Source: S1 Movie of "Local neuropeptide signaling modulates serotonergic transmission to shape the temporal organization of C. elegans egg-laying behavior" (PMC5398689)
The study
The authors use genetics, drugs and light- or histamine-gated channels to test what the uv1 cells, four neurosecretory cells next to the vulva, do in the timing of egg-laying in adult C. elegans hermaphrodites. Egg-laying normally alternates between short bursts (active phases) and long quiet periods.

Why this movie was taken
It shows one freely moving animal, a control with its neuropeptide genes intact, on an agar plate. It expresses channelrhodopsin (ChR2::YFP) from ocr-2 regulatory sequences, which act in uv1 and also in a few head and tail neurons; the strain carries lite-1(ce314). In the described protocol, animals are fed all-trans retinal and get blue light (5 s, 100 W/m2) immediately after the first egg-laying event of an active phase. Single greyscale view under a dissecting microscope; no fluorescence is shown. Numbers mark egg-laying events; blue text marks when the light is on. Playback is 6 times real time. No scale is given.

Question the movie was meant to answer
What do egg-laying and the animal's movement look like before, during and after light stimulation?

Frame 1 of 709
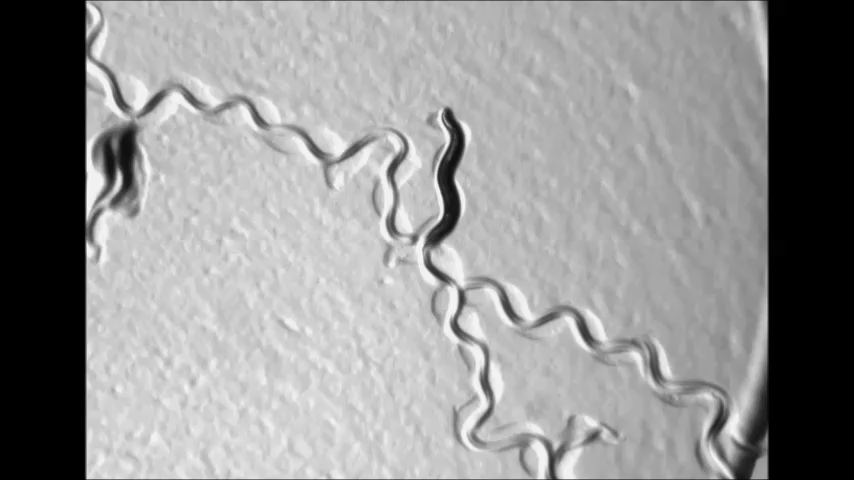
The egg-laying circuit of an adult *C. elegans* hermaphrodite is the system here, observed through its behaviour. From other work, serotonergic HSN neurons promote active phases. HSN and cholinergic VC neurons drive the vulval muscles, whose contraction opens the vulva and expels eggs stored in the uterus. The four uv1 cells sit where uterus meets vulva, well placed to sense egg passage. They contain tyramine and neuropeptides, and earlier studies suggest that they restrain laying.

The experiment will depolarise uv1 through channelrhodopsin just after an active phase begins, asking whether uv1 output can change how that phase continues. Head and tail neurons that also carry the channel could alter locomotion independently, so movement must be read alongside laying. The *lite-1* mutation reduces the animal's own avoidance of blue light.

The animal's body now holds a shallow sinusoidal bend of the kind made by alternating dorsal and ventral muscle contraction. It lies at the end of a matching wavy groove, so it has probably been crawling forward, with its head at the end away from that track. No egg count or light label appears and no egg is evident beside it, consistent with a pre-stimulus baseline. One frame cannot establish its speed or egg-laying phase, and uv1 activity is not visible.

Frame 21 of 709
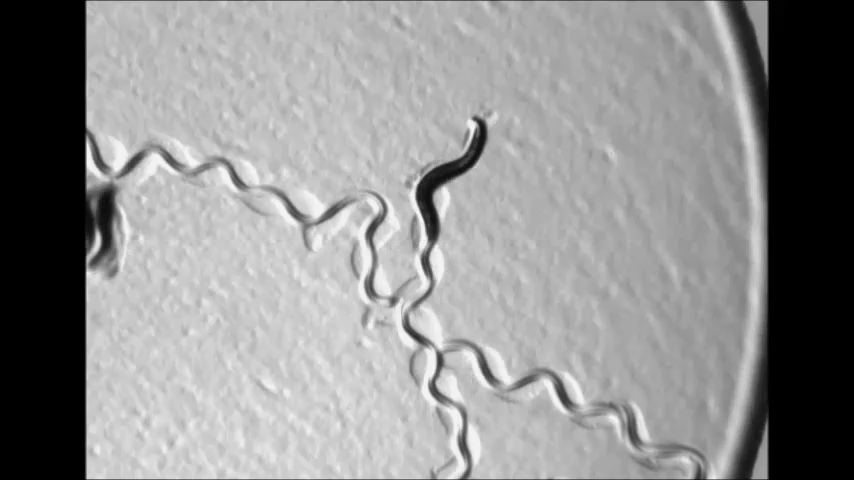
The animal crawls forward by about half a body length, at a fairly even pace, while the observer re-centres it by shifting the view. The bends support this reading of direction, because the first bend behind the head stays almost fixed against the agar as the body slides through it, and a fresh groove opens behind the tail. This is how *C. elegans* pushes itself along: bends start at the head and travel back along the body by alternating dorsal and ventral muscle contraction, and the thin water film limits sideways slip. The earlier, tentative head assignment is therefore stronger.

The picture renews only every ten frames, so an apparent halt between updates is not a pause by the animal. No light label or egg count appears, and no new egg lies in the track; the small mark near the first bend was already on the agar. Locomotion is thus active while no laying is evident, and uv1 has not been driven by light.

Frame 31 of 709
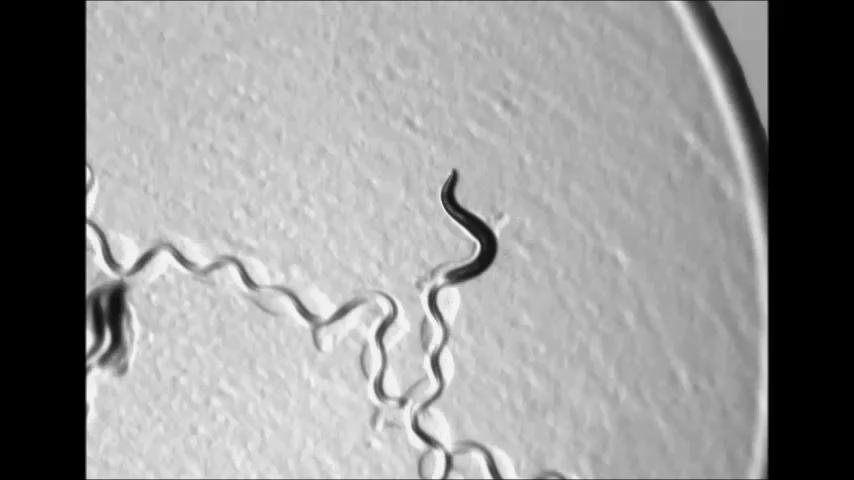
The animal keeps crawling forward, covering roughly another half body length, so the motor circuit is still sending bends from head to tail. Against the fixed marks on the agar, the mid-body now curves through the place where the head was, and the tail has drawn up to the earlier anterior bend. The head has swung to the opposite side and begun the next bend, as expected when head and neck muscles set a path that the rest of the body follows.

The mid-body bend is deeper than those in the groove just behind. Stronger or longer contraction on one side probably produced it, perhaps as a small steering correction, but one bend does not show a change in locomotor state.

The two small marks near the body were there before and have not moved, so neither is a new egg. With no egg count or light label, this remains pre-stimulus crawling without visible laying.

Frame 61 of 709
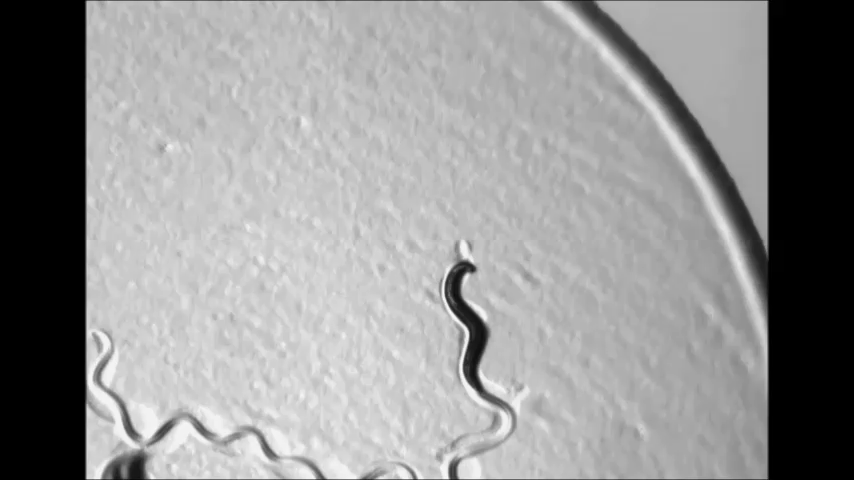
Forward crawling carries the animal about another half body length, then nearly stops while the head keeps working. Measured against the forked mark on the agar, the body slides through its own groove for most of the interval. The tail then stays almost in place while the head tip hooks sharply to one side.

A short, fresh imprint lies just beyond the hooked head, on agar that was bare before. The head therefore probably reached further and then swung aside or drew back slightly. A similar imprint appeared beside the head earlier in this interval. In *C. elegans*, head and neck muscles can bend the head independently of the travelling body wave, so this looks like exploratory head movement during a pause, perhaps with a very small reversal. The older forked mark may have formed in the same way.

The new imprint is at the head, not the mid-body vulva, so it is not evidence of laying. With still no egg count or light label, channelrhodopsin drive of uv1 or head neurons need not be invoked for this pause.

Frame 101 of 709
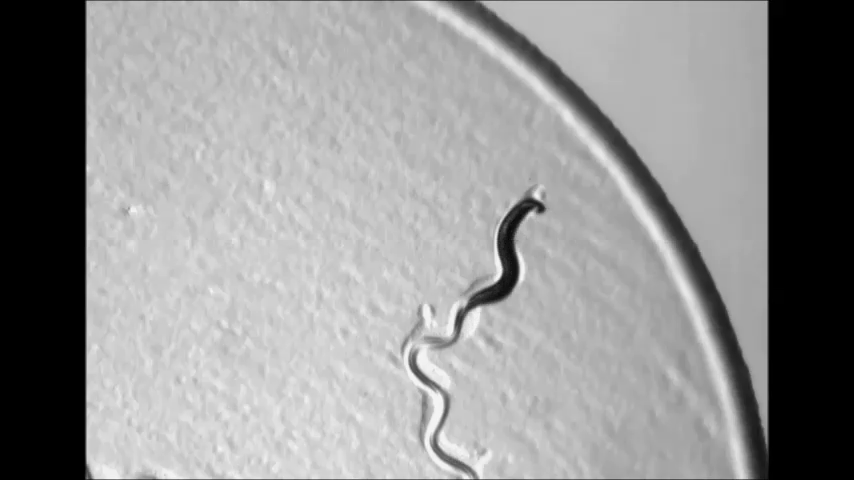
The animal turns the exploratory head bend of the last pause into a change of course, then slows and probes again. From the stop, the head leads off toward the side it had hooked to, and the body feeds through that sharp bend in sequence. The animal then advances a little over one body length on a new heading that takes it closer to the curved rim. Probably, head and neck motor neurons bias contraction to one side, and the travelling body wave passes that bias back, so the head bend set the path.

The imprint ahead of the earlier hook remains as an unused side branch off the groove, supporting the view that the head reached there and withdrew. Forward progress then falls to about half its earlier rate, without stopping, while the head tip hooks to the same side, beside a new imprint. This may begin another turn.

No egg appears along the fresh groove, and no egg count or light label is shown, so this steering and slowing remain part of unstimulated behaviour.

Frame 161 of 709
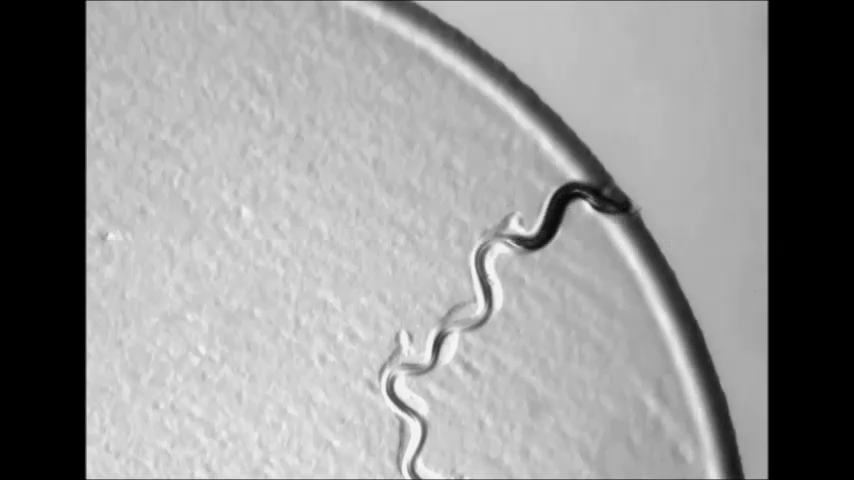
The animal completes the turn begun by its hooked head, crawls about one body length to the curved rim, then stalls with its head at the outer edge. The body again feeds through the head's bend, leaving the last head imprint as an unused side branch. On meeting the rim, the head probes and bends along it, and the anterior body follows partway. The body then holds almost the same posture, and the tail barely moves relative to that imprint.

The textured ground and thick rim look like a bacterial lawn and its border, so the grooves I placed in agar may be tracks through bacteria. If so, head sensory neurons probably detect a change in food, oxygen or touch there; in other studies, *C. elegans* often pauses or reverses at a lawn edge. Mechanical resistance from the thick rim could also contribute.

With no egg, egg count or light label visible, this stop need not involve laying or channelrhodopsin.

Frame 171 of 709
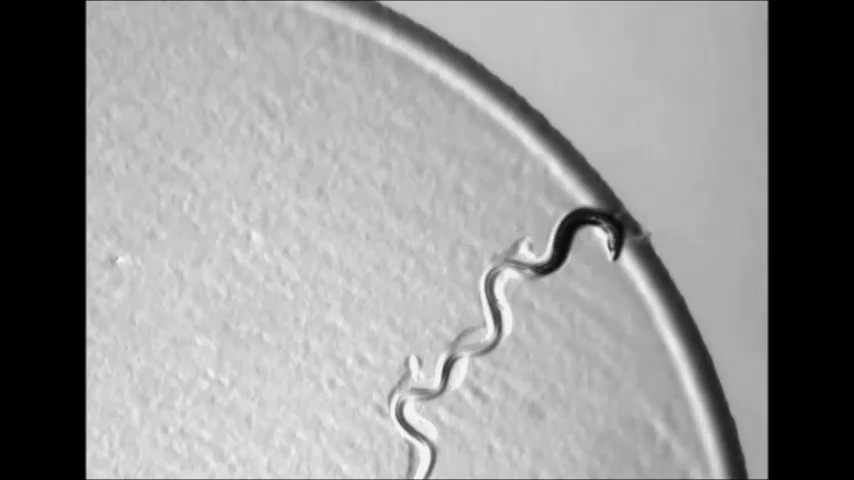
The animal pulls its head back from the lawn edge and bends it sharply inward, so it now points along the inner side of the rim, over bacteria. The rest of the body hardly moves: the mid-body bends and tail keep their positions relative to the side imprint near the tail. Head and neck muscles therefore made this bend largely on their own, without a whole-body reversal. A gap and rough imprint remain where the head had pushed through the rim, confirming that it reached the outer edge and withdrew.

Head sensory neurons probably detected the change in food, oxygen or touch at the border and biased neck motor output to one side; resistance from the rim could also have deflected the head. If the body follows this bend, as it did after earlier hooks, the animal will stay on the lawn. With no egg, count or light label, this is still unstimulated behaviour.

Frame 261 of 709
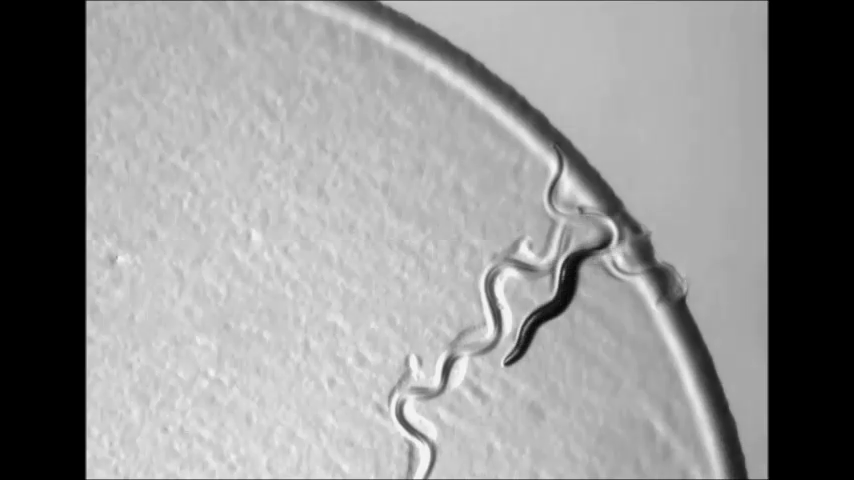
The egg-laying circuit switches to an active phase: the animal expels its first counted egg from mid-body while rounding the sharp bend at the lawn edge. The egg emerges on the outer, stretched side of the bend. In other recordings, HSN activity before egg release peaks when the vulva and nearby body wall are most relaxed (PMC5142809), so this posture fits vulval-muscle contraction driven by HSN and VC input. The egg stays in the groove as the animal advances and pushes its head beyond the border.

Blue light comes on with the head still outside. The head bends back and the animal reverses past its egg by roughly two-thirds of a body length, its tail cutting a new groove to the rim. Backing has stopped by light-off. The head then turns inward, away from the vulval side, and the animal crawls forward over bacteria at about a right angle to its previous course.

The light should depolarise uv1, which in other recordings often stays silent after the first egg of a burst (PMC5142809). The reversal need not come from uv1: the *ocr-2* promoter can reach the avoidance neuron ASH, and the lawn edge or residual light sensing could contribute. The count stays at one, but too little time has passed to show that laying has stopped.

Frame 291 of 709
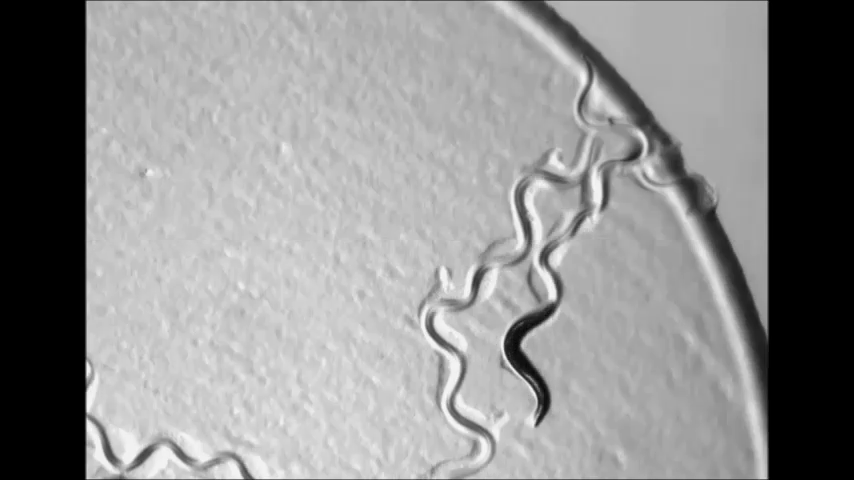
After the light, the animal returns to sustained forward crawling while egg-laying stays silent. It moves slightly more than one body length away from the lawn edge without stopping, at about one and a half times its average pace before it reached the rim, and its tail passes the place where its head had been. A short side branch off the new groove marks a head swing that the body did not follow. The forward motor circuit is therefore running vigorously, as expected if an escape response is still raising speed, and whatever drove the reversal did not leave lasting slowing or paralysis.

The first egg still lies near the rim. No second egg is evident along the fresh groove, and no new count or light label appears. Transmitter released from uv1 could probably hold back laying beyond light-off: in other work uv1 tyramine acts partly through the chloride channel LGC-55 on HSN (PMC5142809), and its neuropeptides may act for longer. This interval fits that idea, but a normal gap between eggs, or a burst that ended by itself, would look the same.

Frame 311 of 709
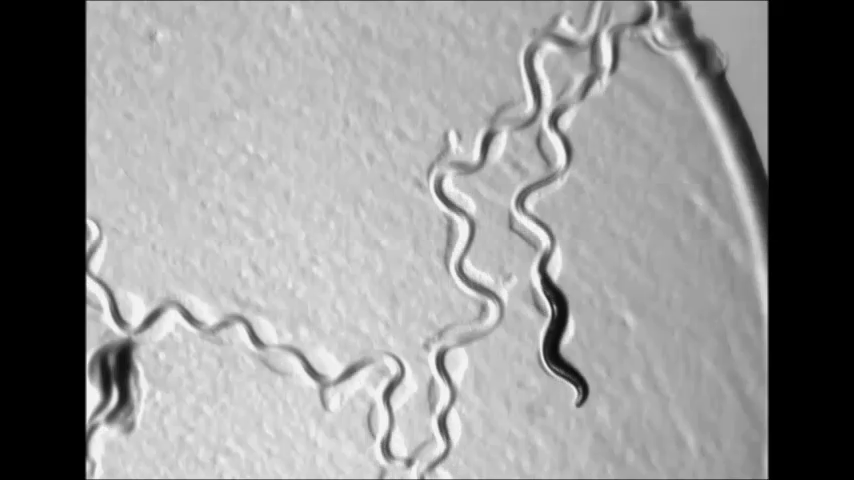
The animal keeps crawling forward at a fairly even pace, and the egg-laying circuit stays silent. The body covers nearly one body length along its own groove, and the tail has almost reached the place where the head was, with no reversal or long pause. The newest bends are shallower than those made just after the animal left the lawn edge, so the motor circuit has probably shifted from steering to a straighter run over bacteria, roughly alongside the rim.

No egg is evident in the fresh groove, and no new count or light label appears. The older grooves now in view, probably this animal's pre-stimulus path, also lack obvious eggs, which fits a quiet phase before the first counted egg.

Laying has thus remained silent while locomotion is vigorous, so a general motor block is an unlikely explanation. The silence would fit lasting uv1 inhibition of HSN or the vulval muscles, but a spontaneously short burst remains possible.

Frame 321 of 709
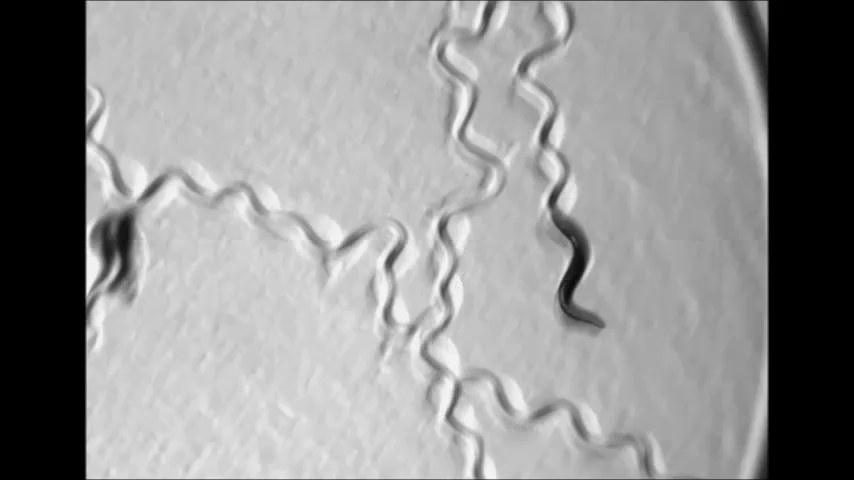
The animal continues its forward run at about the same pace, covering a little under half a body length with no sign of a pause or reversal. The bend its head was making is now at mid-body, in nearly the same place on the bacteria, while the head has swung to the other side, toward the lawn edge. Head and neck muscles have thus begun the next half-wave as the body slides through the last one. One such swing is part of normal crawling and need not mean a turn.

Egg-laying remains silent: no egg is evident in the newly exposed groove, and the count has not reappeared. This adds only a short stretch to the quiet period, so it does not separate lasting uv1 inhibition from an ordinary gap or a burst that ended by itself. The older grooves newly in view ahead show no obvious eggs, but their age and maker are uncertain.

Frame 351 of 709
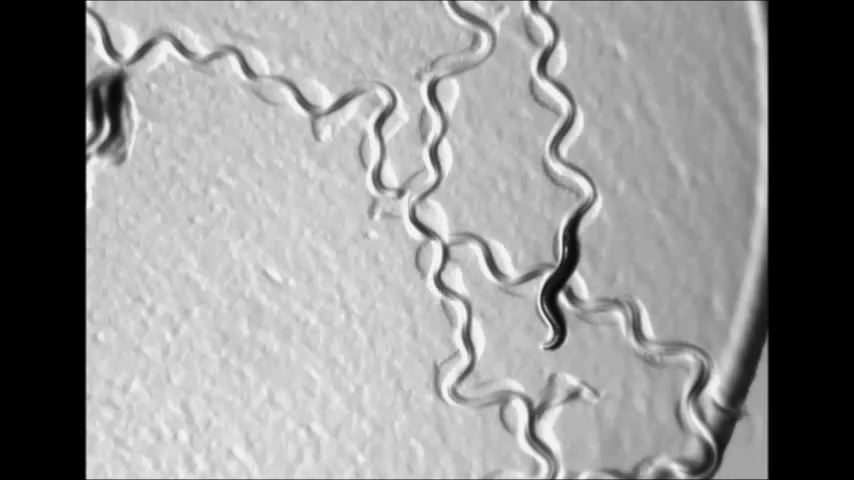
The animal crawls forward a little over one body length across an older groove, then slows, while egg-laying remains silent. The head swing toward the lawn edge became the next bend, and the body slid through it and left it in the groove, confirming an ordinary half-wave and not a turn. The head passes over the groove with little loss of pace. Only once it is on the far side does the animal slow by about a third, as the head tip hooks away from the rim.

Touch-sensitive neurons in the head could register the ridge or the thinned bacteria there, but the lag makes a spontaneous slowing equally likely. The slowing comes well after light-off and involves no reversal, so it need not reflect a lingering effect of channelrhodopsin in head neurons. The hook may be exploratory, and has not yet set a new course.

No second egg is evident in the fresh groove and no new count appears, so the quiet period lengthens. Lasting uv1 inhibition and a spontaneously ended burst both still fit.

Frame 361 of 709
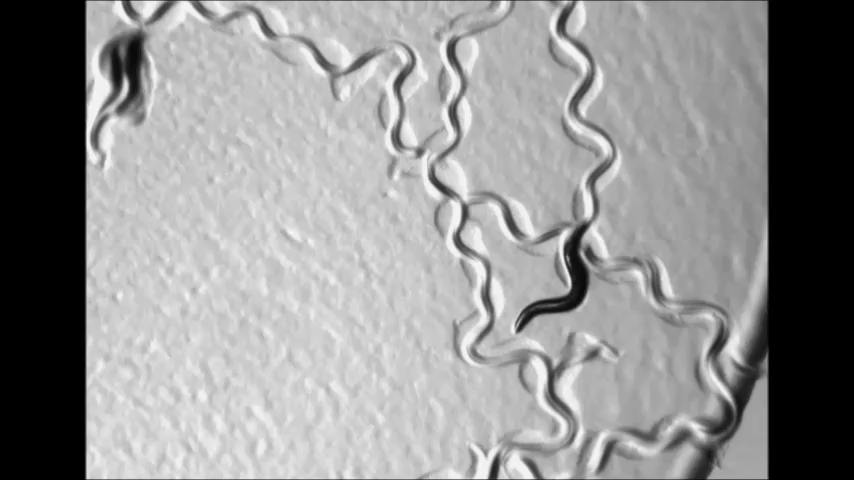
The animal turns its exploratory head hook into a real change of course, heading away from the rim and deeper over the bacteria. Relative to the old groove crossing, the body advances about a third of its length. The head leads off toward the side it had hooked to, and the anterior body now follows through a deep bend, while the tail reaches the crossing. This resolves the earlier uncertainty about the hook: head and neck muscles probably set the new path, and the travelling body wave carries the bend backward, just as in the turns before the light. Steering is therefore intact after stimulation. The head now nears another old groove, so contact cues could have contributed, but spontaneous turning would look the same.

No egg is evident in the newly vacated groove, and no new count appears. The silence spans both running and turning, but its cause remains unresolved between uv1 inhibition and a naturally ended burst.

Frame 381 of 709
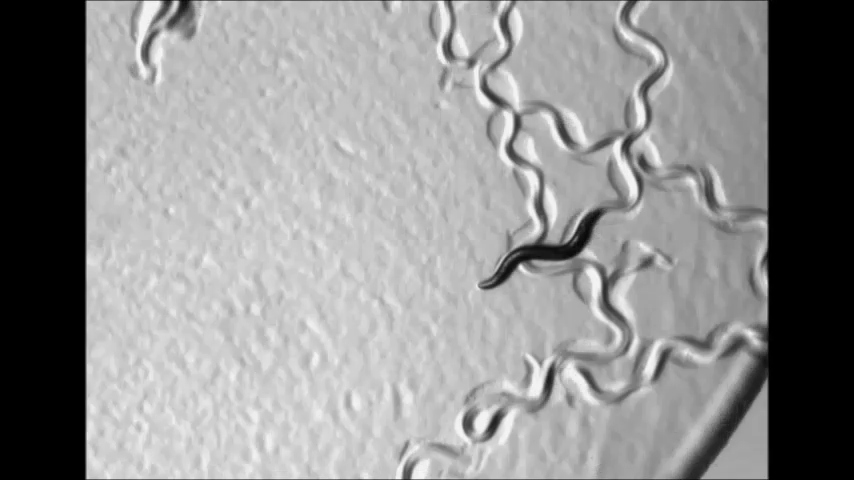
The animal completes its turn and crawls on from the lawn edge, crossing the second old groove onto unbroken bacteria while egg-laying stays silent. It advances about two-thirds of a body length, with similar progress in each half of the interval and no evident reversal. The deep turning bend stays behind in the groove as the tail slides out of it, while the head swings into shallower alternating bends, so the new heading has been set and the motor circuit is back to regular waves.

The head briefly lies in the bend of the old groove, then leaves through its outer side instead of following it, with no loss of pace. Meeting a groove therefore does not by itself slow or steer the animal, which weakens touch as the cause of the earlier slowing and makes a spontaneous change of pace more plausible.

No egg is evident along the fresh groove, and no new count or light label appears. The silence continues through normal locomotion, but this still cannot separate lasting uv1 inhibition from a burst that ended by itself.

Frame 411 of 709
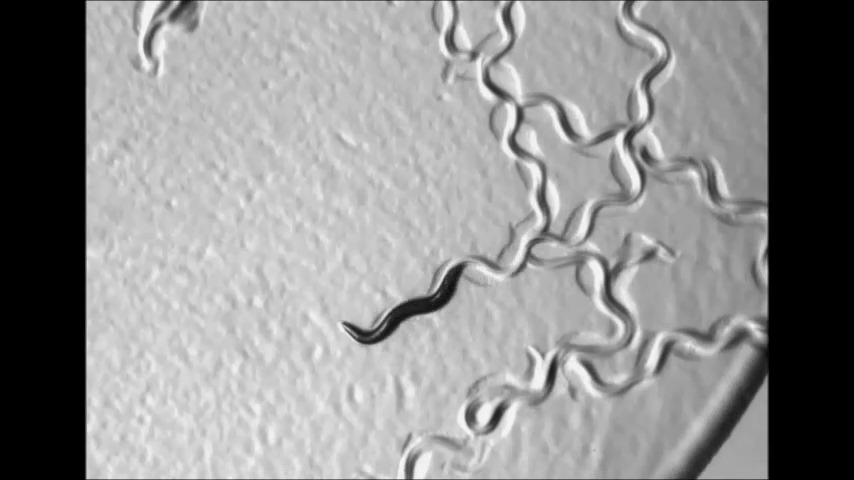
The animal settles into a steady forward run over unbroken bacteria. It covers slightly more than one body length, so its tail has now passed the place where its head was. It advances in every part of the interval without stopping or reversing, and the bends stay almost fixed on the lawn as the body slides through them, so the forward motor circuit is sending regular waves with little slip.

A faint scuff beside the new groove marks where the head tip had been before it swung to the other side. The body followed the later swing and kept the same general heading. Head and neck muscles thus probably sweep slightly wider than the path the body takes, here without producing a turn.

The fresh groove contains no evident egg, and no new count or light label appears. This prolongs the silence during vigorous crawling, but lasting uv1 inhibition and a spontaneously ended burst remain equally possible.

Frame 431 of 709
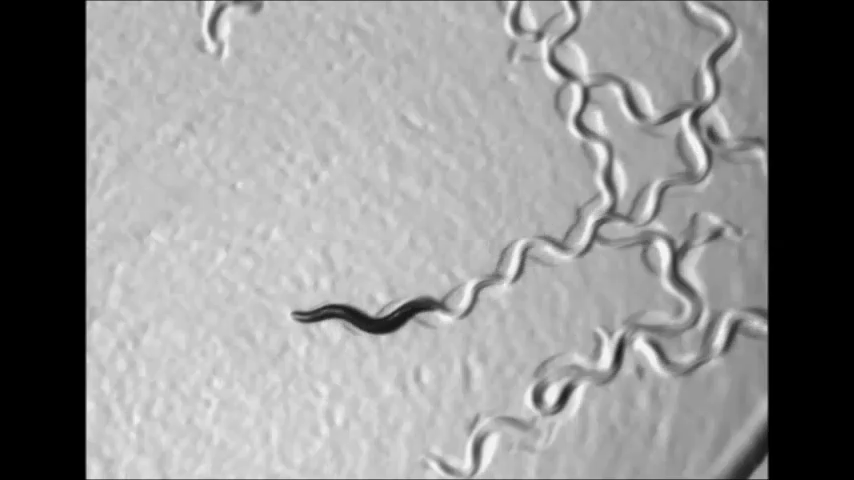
The animal extends its forward run over unbroken bacteria by about four-fifths of a body length while the egg-laying circuit stays silent. It keeps the pace of the preceding run, with no pause or reversal.

The bend just behind the head at the start stays nearly fixed on the lawn and ends up around the tail, so body-wall muscles are passing the wave backward with little slip. The newest bends are shallower, and the path curves gently away from the lawn edge. Head and neck motor neurons are probably making a slight steering bias, much weaker than the sharp hooks that set the earlier turns.

No egg is evident in the newly vacated groove, and neither a count nor a light label appears. The silence again fits either lasting uv1 inhibition or a burst that ended by itself.

